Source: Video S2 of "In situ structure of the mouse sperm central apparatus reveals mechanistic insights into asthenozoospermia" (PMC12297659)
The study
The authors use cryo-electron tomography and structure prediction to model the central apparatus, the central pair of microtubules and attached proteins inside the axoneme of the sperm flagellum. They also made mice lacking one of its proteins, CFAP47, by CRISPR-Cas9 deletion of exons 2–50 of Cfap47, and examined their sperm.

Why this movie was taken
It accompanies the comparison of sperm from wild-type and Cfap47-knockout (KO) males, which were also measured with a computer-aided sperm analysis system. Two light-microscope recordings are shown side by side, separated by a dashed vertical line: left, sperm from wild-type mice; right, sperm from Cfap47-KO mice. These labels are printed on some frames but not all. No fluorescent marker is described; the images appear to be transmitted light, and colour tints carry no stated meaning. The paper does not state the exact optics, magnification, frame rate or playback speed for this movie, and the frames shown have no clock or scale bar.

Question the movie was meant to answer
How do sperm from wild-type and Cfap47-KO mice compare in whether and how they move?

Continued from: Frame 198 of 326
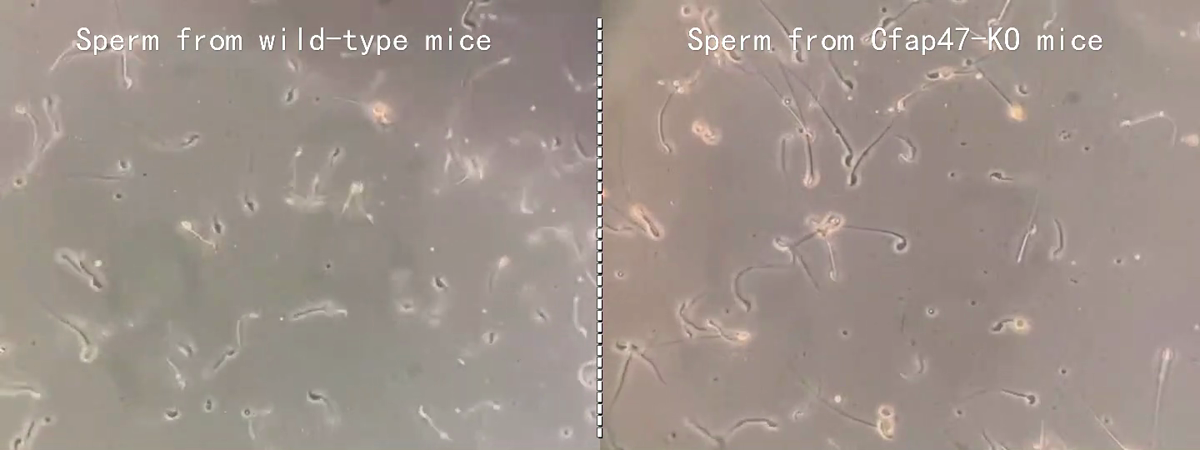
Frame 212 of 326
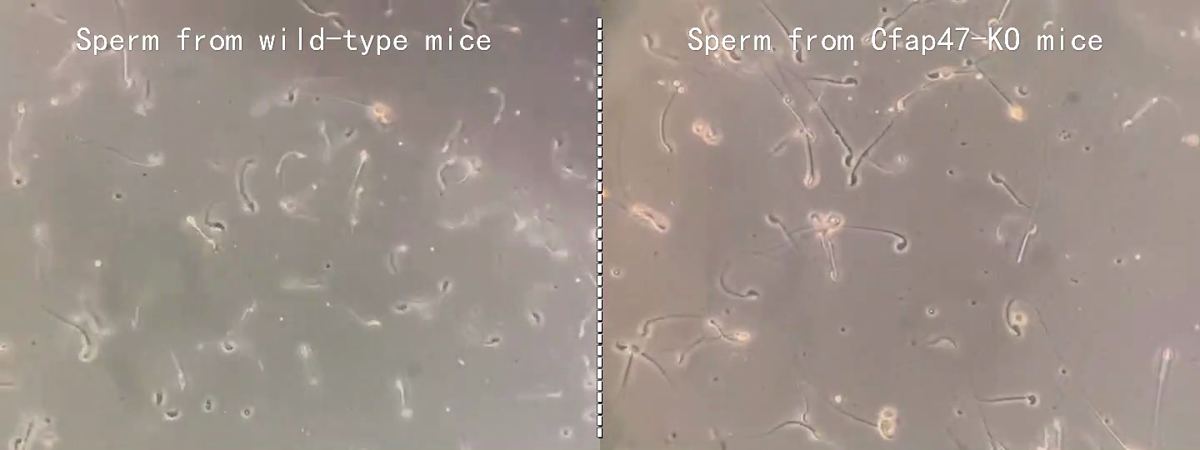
Wild-type axonemes can move a sperm past a contact as well as through fluid. A bright-headed cell lying beside an attached neighbour slowly slides headfirst until the two lie almost end to end. It is not the short, bright-headed sperm that stalled earlier; that one still lies against its own attached neighbour, whose tail bends and straightens about every four frames. The looped cell to the right still opens and refolds around its fixed end as free sperm pass.

Mutant dyneins again bend flagella with little travel. The cell below and left of the clump stays nearly straight for several frames, flips, and then slowly builds a hook near the same spot. At lower right, a tail beside a bright head swings from sideways into a curl, while a straighter one below mainly pivots. On the clump's left, one head turns back and forth and then starts to move away from the clump, so its progress is slow and interrupted. The clump's right-hand tail keeps its curve, and several long tails stay straight, so activity may be intermittent in some mutants and absent in others.

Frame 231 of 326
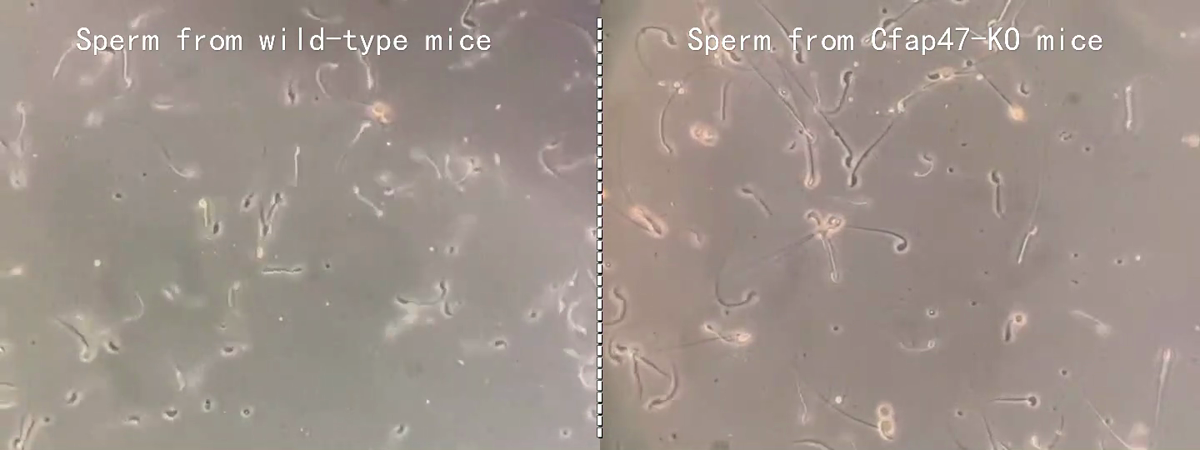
Wild-type axonemes keep beating even when the head is held. Several heads near the right side of the wild-type field keep their places but rock from view to view, each trailing a faint tail that curves to different sides. Their heads are probably stuck to the surface while the tails beat out of focus, so rocking reports recoil from the beat. Free neighbours are again replaced between views.

In the knockout, the cell below and left of the clump shows how its beat differs: a bend to one side builds for seven to nine frames into a deep U, then opens within a frame or two and starts again on the same side, around an almost fixed head. Held wild-type tails complete a whole cycle in three to five frames. Dyneins can thus repeat the bending cycle without CFAP47, but slowly and one-sidedly in this cell.

The mutant on the clump's left has moved off headfirst by a few head lengths. Another mutant, at right, comes into view and moves farther still with a changing curve. Weak thrust is likely in both, though drift may add. Several long tails are still straight and inert.

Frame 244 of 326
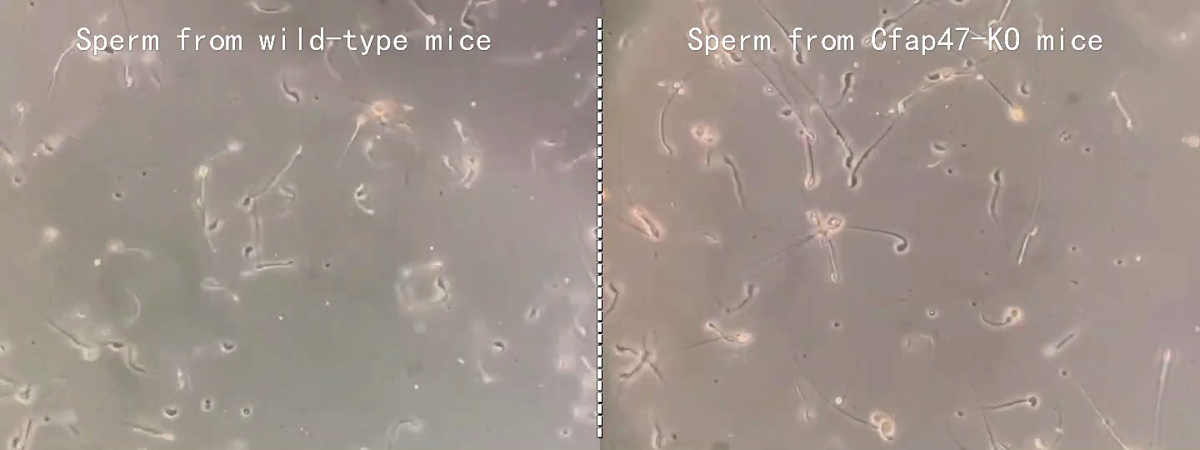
Wild-type axonemes keep reversing bends around held ends. Near the right side of the wild-type field, several closely placed sperm go from arched to nearly straight and then overlap in a ring-like outline with little net shift. Above them, another held flagellum loops and reopens repeatedly, while free neighbours are replaced between views.

In the knockout, the sperm that left the clump's left side arches broadly, straightens, swings steeply upright and bends again, and its head ends a few head lengths farther from the clump. It therefore travels, but along a turning path with large single bends. The centre-right mutant sweeps its tail sideways around a stationary head, and tails at lower left go from long and curved to crossed and short. The cell at right keeps turning and doubles back, so its movement gives little lasting progress. The cell below and left of the clump holds its U for several frames before it opens. The clump's right-hand tail still holds its curve, and the long straight tails remain inert, so poor propagation, inactivity and attachment probably all limit progress.

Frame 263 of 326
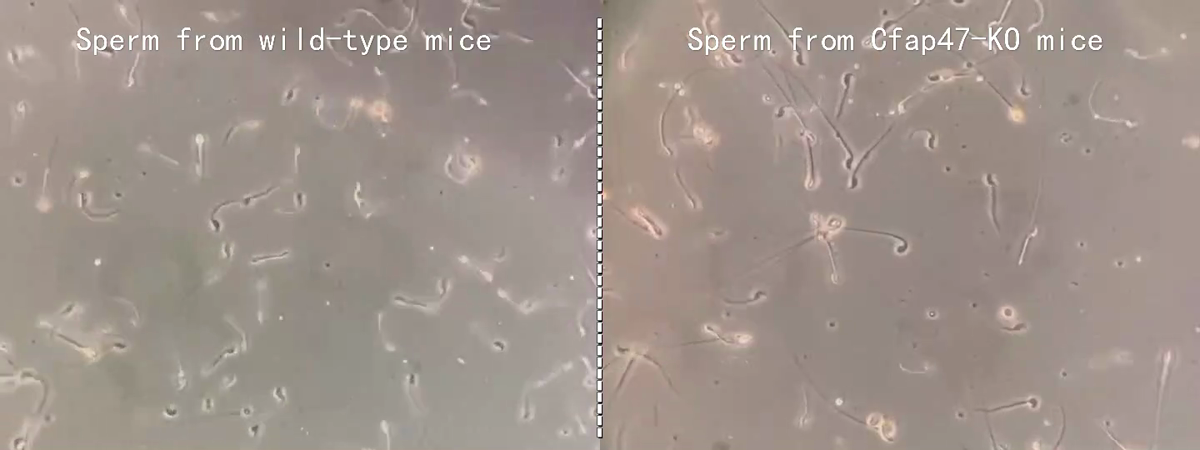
Wild-type axonemes keep most free sperm on the move, so cells near the wild-type field's left side are replaced from view to view. The ring-like outline on the right opens into separately placed sperm, which confirms that overlap made it. The short, straight, bright-headed cell has passed its attached neighbour and edges headfirst through the interval with its tail almost straight.

In the knockout, dyneins still complete bending cycles without progress. The cell below and left of the clump opens into a broad U, tightens to a hook and then flattens near the same spot, while the centre-right tail swings through several directions around its head. At upper right, a nearly straight mutant curls into a wide hook, so a straight tail need not be permanently inert. The sperm that left the clump reaches a pair of heads near the field's edge, so it has crossed more than its own visible length, though slowly and with turns. The clump's right-hand tail and the longest straight tails remain unchanged, again suggesting that activity varies between cells rather than being uniformly lost.

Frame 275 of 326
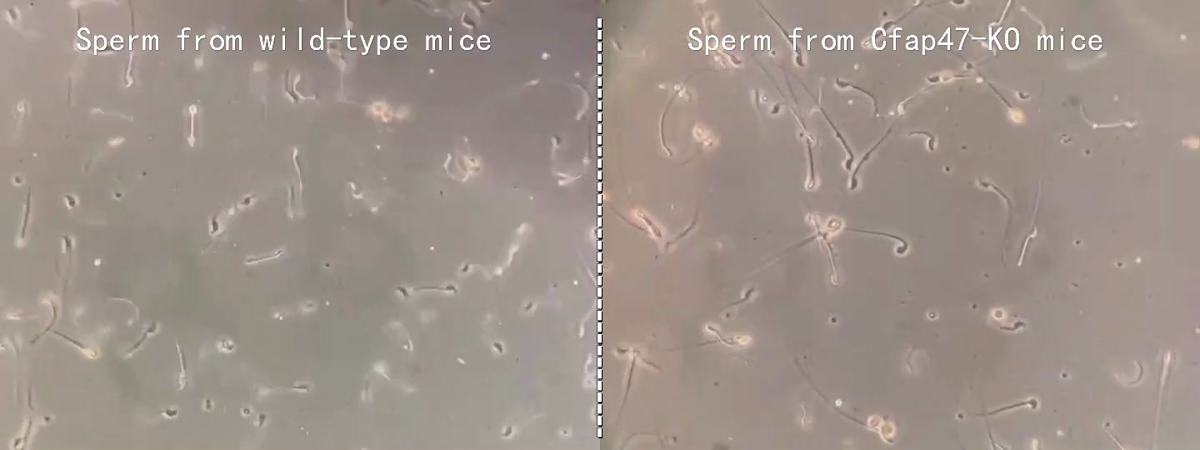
Wild-type dyneins are producing a regular beat: the looped sperm on the right side of the wild-type field alternates between a curled and a short, extended shape about its fixed end, repeating about every four frames. Such even switching is expected when bends are initiated and reversed on a steady rhythm, though sampling could hide a faster true frequency. The straight, bright-headed cell toward the left keeps edging headfirst; its bends are probably small or in depth.

Mutant bending is slower and less even. The cell below and left of the clump goes from flat to hooked, flat, diagonal, deeply curved and diagonal again near one spot, perhaps reflecting poor bend timing. The centre-right tail mainly tilts back and forth about its head, then arches, and the upper-right hook reopens. Near the field's left edge, a mutant moves headfirst by a few head lengths and turns, so weak thrust is likely, though drift may add. The clump's right-hand tail and the longest straight tails remain inert.

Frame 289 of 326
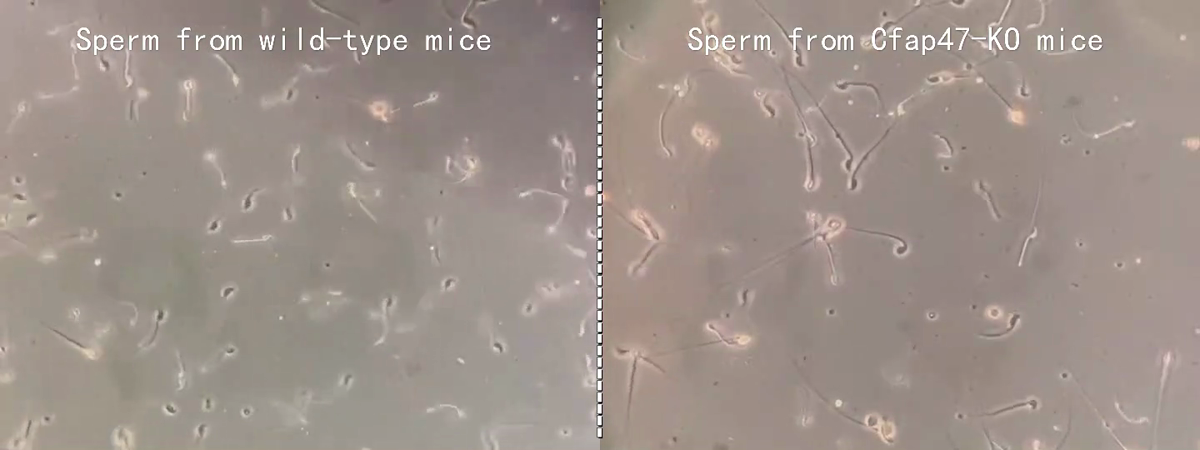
Wild-type axonemes are still producing net thrust at different speeds. The straight, bright-headed sperm keeps edging headfirst while its tail tilts to one side and back, and another wild-type cell below and left of it travels headfirst toward the left edge, its long tail briefly in focus behind. Both move several times faster than the suspended specks drift, so both are probably swimming. An attached neighbour keeps its head fixed while its tail alternately arches and drops from view, probably because the beat carries it through depth.

In the knockout, dyneins again spend large bends in place. The cell below and left of the clump goes from diagonal to hooked, widely arched, S-shaped and arched again, then ends short near the same spot. At right, a long mutant tail folds over, then becomes nearly straight with little displacement. Such bends probably fail to propagate as a balanced wave, though tethering would also limit progress. The clump's right-hand tail and the longest straight tails remain inert.

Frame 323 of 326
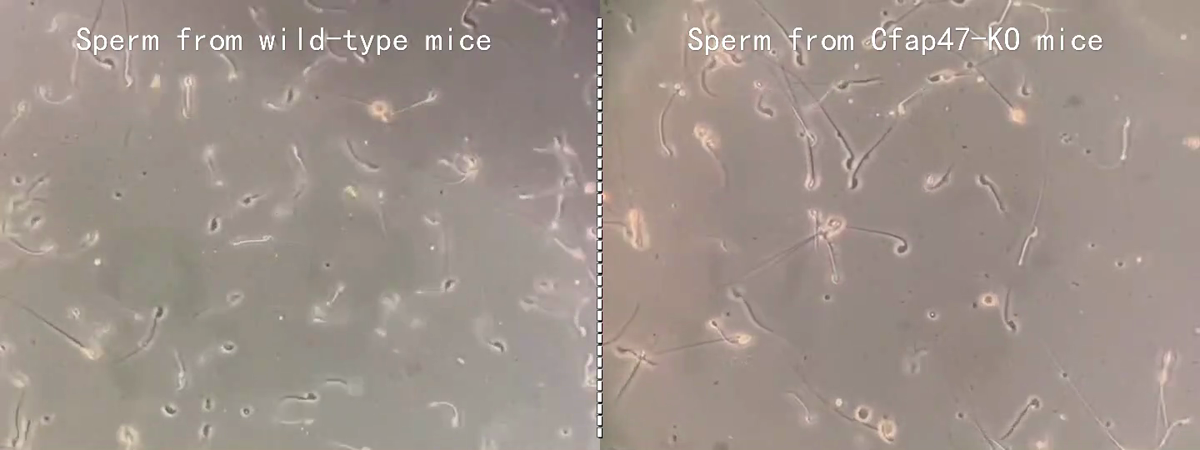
Mutant axonemes keep generating and releasing bends without carrying their cells far. The knockout sperm below and left of the central clump goes from S-shaped to nearly straight, throws a wide arch that lasts several frames, drops largely from view and reappears extended, all near one spot. Above the clump, a tail holds an arch for about eight frames, lies nearly straight for about fourteen, then arches again around a nearly fixed head, and the cell at far right swings from oblique to upright. The clump's right-hand tail and the longest straight tails remain inert.

Every wild-type sperm becomes motionless at once early in this interval, including free cells that had been swimming. That side has almost certainly run out and been held on its last image, so it says nothing about flagellar arrest.

Taken with the earlier views, CFAP47 is not required to build long tails or for dynein-driven bending, although other Cfap47-mutant mice are reported to have abnormal flagella (PMC10326514). Its loss leaves more flagella inactive and the active ones slow and poor at propulsion, probably because central-apparatus control of bend timing and propagation is impaired, though attachment contributes.

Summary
Sperm swim when axonemal dyneins slide doublet microtubules and the central apparatus, acting through radial spokes, helps time that sliding so bends travel tailward (known from other work; PMC10774353). There is no clock, so times are frame numbers.

From frame 1 both genotypes have heads and long tails. Through frame 290, most free wild-type sperm were replaced between views, some advanced headfirst faster than suspended specks drifted (86, 142–155, 244–289), and held ones cycled about every three to five frames. One rigid wild-type cell slid tail-first, so gentle flow and inactive cells exist there too. The wild-type side then froze, almost certainly because its recording had ended.

Many knockout tails stayed inert throughout, including the longest straight ones and the curved tail on the clump's right. Others bent repeatedly in place, especially the cell below and left of the clump (10–323), whose bends built over several frames and then snapped open. A few mutants travelled slowly by several head lengths or more, two toward the clump (21–46), one from the left to the clump (132–187) and one away from it (210–250). Poor bend timing or propagation is my inference.

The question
Wild-type sperm are mostly active and progressive, whereas Cfap47-KO sperm are often motionless, and the active ones mostly bend slowly in place or travel slowly along turning paths. The movie answers this clearly in qualitative terms: about two-fifths of the image area covered by wild-type cells and particles is still covered 20 frames later, against about two-thirds in the knockout. CFAP47 is therefore needed for normal motility but not for all bending. It answers only partly how the beat fails: there are no speeds in real units, equal playback speed of the two sides is not stated, waves along the tail are not resolved, and surface attachment and cell death remain confounders.

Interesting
1. Mutant sperm of one genotype range from inert to strongly bending. CFAP47 loss may make beat initiation unreliable, or inert cells may be dead. I am confident of the variation, not its cause. Viability staining, mitochondrial potential measurements and ATP reactivation of demembranated sperm would separate these.

2. In the best-followed mutant, a bend to one side grew for several frames into a hook or U and then opened within a frame or two, at uneven intervals of about 6 to 13 frames (104–139, 207–236), against three to five frames per cycle in held wild-type sperm. Switching between opposing dynein sets may be delayed without CFAP47. I am moderately confident of the slower pattern; fast wild-type beats may be undersampled, and unequal playback would matter. High-speed waveform tracing of head-tethered sperm of both genotypes would test it.

3. Several mutants moved farther than drifting specks, one by more than its visible length (210–250), so residual thrust probably exists, perhaps because other central-apparatus proteins partly compensate. My confidence is moderate, since flow differs with depth. Tracking on a non-stick surface with flow beads, alongside immotilised controls, would test it; tomography of mutant axonemes could show what remains.

